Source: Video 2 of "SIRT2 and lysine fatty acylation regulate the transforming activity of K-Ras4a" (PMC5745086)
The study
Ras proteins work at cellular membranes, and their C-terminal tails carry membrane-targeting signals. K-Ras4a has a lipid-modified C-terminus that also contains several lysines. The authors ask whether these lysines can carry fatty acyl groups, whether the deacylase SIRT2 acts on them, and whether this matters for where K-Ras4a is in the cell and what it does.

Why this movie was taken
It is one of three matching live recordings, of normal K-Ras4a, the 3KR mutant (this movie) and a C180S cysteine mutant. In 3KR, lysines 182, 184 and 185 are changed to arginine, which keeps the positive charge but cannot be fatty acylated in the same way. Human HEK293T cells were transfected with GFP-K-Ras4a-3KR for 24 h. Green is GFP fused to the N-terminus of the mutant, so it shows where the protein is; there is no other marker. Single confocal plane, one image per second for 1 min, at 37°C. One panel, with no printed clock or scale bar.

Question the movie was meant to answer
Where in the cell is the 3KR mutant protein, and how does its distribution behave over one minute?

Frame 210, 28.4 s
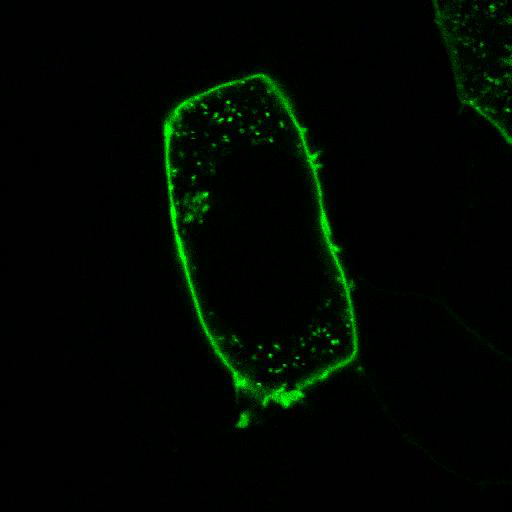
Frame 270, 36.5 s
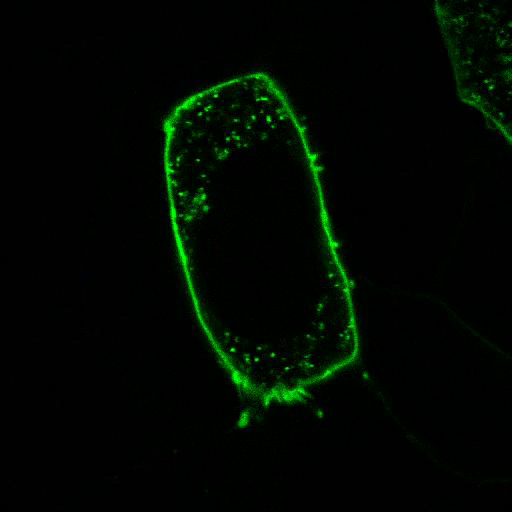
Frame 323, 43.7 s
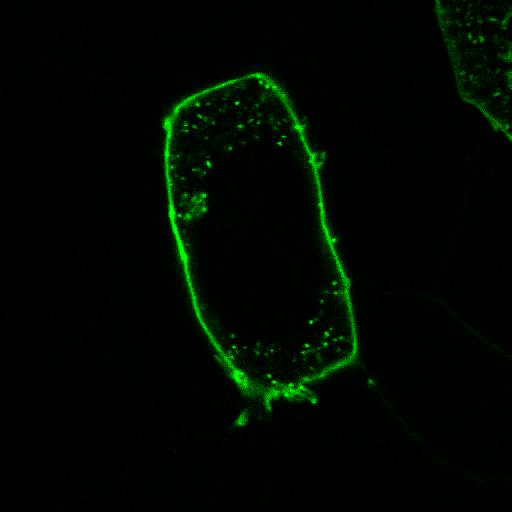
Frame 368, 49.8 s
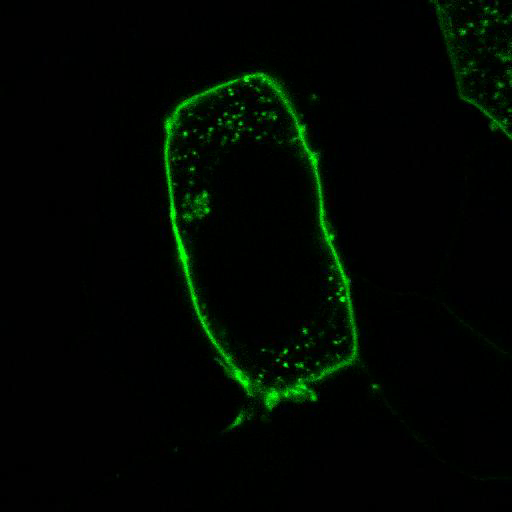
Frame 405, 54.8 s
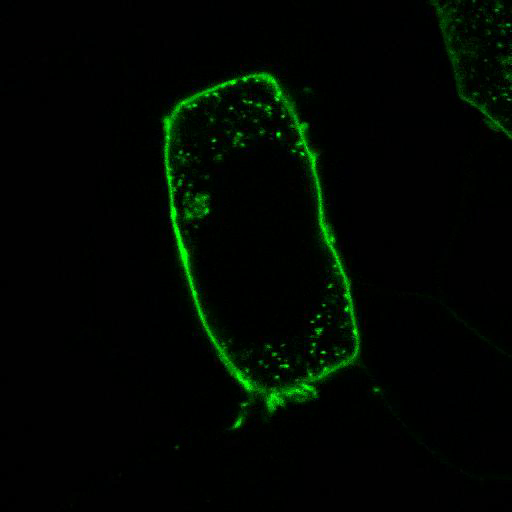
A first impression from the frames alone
A labelled bead travels outward along a thin fibre in stops and starts. Seen: a bead becomes visible at the fibre root at about 25 s. It is farther out in most later images, nearly still between about 37 and 40 s, and fastest after about 55 s. It never returns. Established: retraction fibres, filopodia and intercellular tubes can carry vesicles or membrane swellings, and migrasomes can form on retraction fibres. Inference: a K-Ras4a-bearing carrier or a travelling membrane swelling is leaving the cell body, which would be a possible route for moving Ras toward other cells or the substrate. The stop-and-go course argues against simple drift of the fibre through the plane.

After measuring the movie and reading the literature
Bright speck glides along a dim neighbour's edge
In one event, a bright spot of mutant K-Ras4a leaves the corner of a strongly labelled cell and moves about 4 micrometres outward in 33 seconds, and the "fibre" it follows looks like the edge of a dimly labelled neighbouring cell rather than a free thread.

What drives the bead, whether it is attached to the line, and whether it reaches another cell are all untested: there is one marker, one plane and one event (1 bead in 1 of 3 movies).

The bead itself is real. Among 60 distinct one-second images, a bump appears outside the bright cell's lower-right corner at 23-25 s, separates, and by 59 s has moved 43 px along a nearly straight path. On a scale estimated from the paper's matching still, this is about 4 um at 0.11-0.13 um/s. Its speed is uneven beyond localisation error, with slow spells at 34-39 and 49-53 s, but organised stop-and-go is not established (p=0.07).

The track needs a different reading. With contrast stretched, the "fibre" is one of several dim lines meeting in three-way junctions, with a faint curved rim inside one polygon. I infer outlines of weakly expressing neighbours, so the bead runs beside a neighbour's edge rather than along a free retraction fibre.

It most probably comes from the bright cell: it emerges at a corner that had just withdrawn a spike, and its contrast is 3-10 times the maximum measured farther along the border. It does not look like the tip of an ordinary in-plane filopodium: the one measured on this cell has a shaft of 66-104 grey levels, while the line behind the bead peaks at 8-12, like the line ahead. Drift amounts to a few pixels, mainly across the path.

Attachment to the line is uncertain. The bead stays within 1.7 px of the line ahead and shares its slow sideways shift, but that agreement vanishes after cubic detrending, and the line behind lies 1.3-3.3 px to one side in 13 of 13 images. A membrane packet moving along the border is the best account (about 50%); a slanting protrusion sweeping through the plane (22%) or a thinly tethered tip (15%) remain open.

Neither the wild-type nor the C180S movie shows an equivalent (0 of 2), but neither shows a comparable dim border, so nothing links the event to the lysine mutation.

The paper uses the movie for internal puncta; the figures and passages opened do not mention the bead. Membrane spots moving along nanotubes (nearest, PMC5591308), KRAS in nanotubes and contact transfer of H-Ras are already known. What is left is one new instance of a known kind of movement in a slightly different setting. A membrane dye with fast z-stacks and a second colour in the neighbour would decide between the rivals.

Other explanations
1. A protrusion slanting through the plane, seen in cross-section and sweeping sideways, 22%. For: gives a round spot without a shaft; the side offset of the line behind and the failed cubic-detrended test allow it. Against: would have to stay within 1.7 px of the line ahead over 43 px. Not excludable without z data.
2. Tip of a growing in-plane filopodium along the border, 15%. For: protrusive corner; the mean speed is plausible for protrusion (established knowledge, not tested). Against: the one filopodium measured on this cell (6-16 s) has a shaft of 66-104 grey levels, while the line 12-20 px behind the bead peaks at 8-12, like 9-11 ahead. A much thinner tether remains possible.
3. Endosome of the dim neighbour, 5%. Against: no comparable spot in the interior box examined; first seen at the bright corner.
4. Fixed swelling on a tilted fibre with the motion coming from drift, 3%. Against: cell and line shift a few px, mainly across the path, not 43 px along it.
5. Codec or repeated-frame artefact, under 2%: continuous over 34 distinct images.
Cargo in an open nanotube belongs to the main family but has no positive evidence.

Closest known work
Nearest: PMC5591308 (passages opened): GFP-tagged membrane aggregates move one way along breast-cancer nanotubes at 2.7 +/- 0.3 um/min (n=21). Same: discrete spots of membrane label moving one way. Differs: nanotubes, no Ras, near-uniform speed; here about 7 um/min on an estimated scale, uneven, by a cell border.
PMC6678395 (passages opened): GFP-KRAS G12D traffics through tunnelling nanotubes between colon cancer cells. Same: tagged KRAS between cells. Differs: oncogenic KRAS, nanotubes, mostly FRAP and long time-lapse.
PMC2065899 (passages opened): GFP-H-Ras passes from B cells and HEK293 transfectants to lymphocytes by contact. Differs: lymphocyte recipients.
PMC6386245 (passages opened): WNT3A puncta move along filopodia from a high- to a low-expressing HeLa cell. Similar geometry, different cargo.
PMC11257967 (search abstract only): review of protrusions in material transfer.
Left as new: only the setting, one K-Ras4a-3KR spot moving beside an apparent dim-cell border.

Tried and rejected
Went against or did not support the reading: organised pauses p=0.07; cubic-detrended co-movement -0.02; line behind offset to one side in 13 of 13 images; no fair comparison borders in the other movies; line sums after passage 24-29 against 22-35 before, so no consistent trail in 3 positions. My first report said the bead was "5 or more times" brighter than the border; the measured range is 3-10 times.
Spot tracking in three movies (12 or more images): the bead had the largest net travel (38.8 px) and efficiency (0.79; the rest of this movie 0.55 or less). Video 3's best was 31.4 px, 0.72, now viewed and protrusion-like; Video 1's largest net was 22.8 px. Linking of crowded puncta is crude.
Rejected: whole-line sliding and drift. Searches for Ras packets on cell borders found no match; they are not exhaustive.

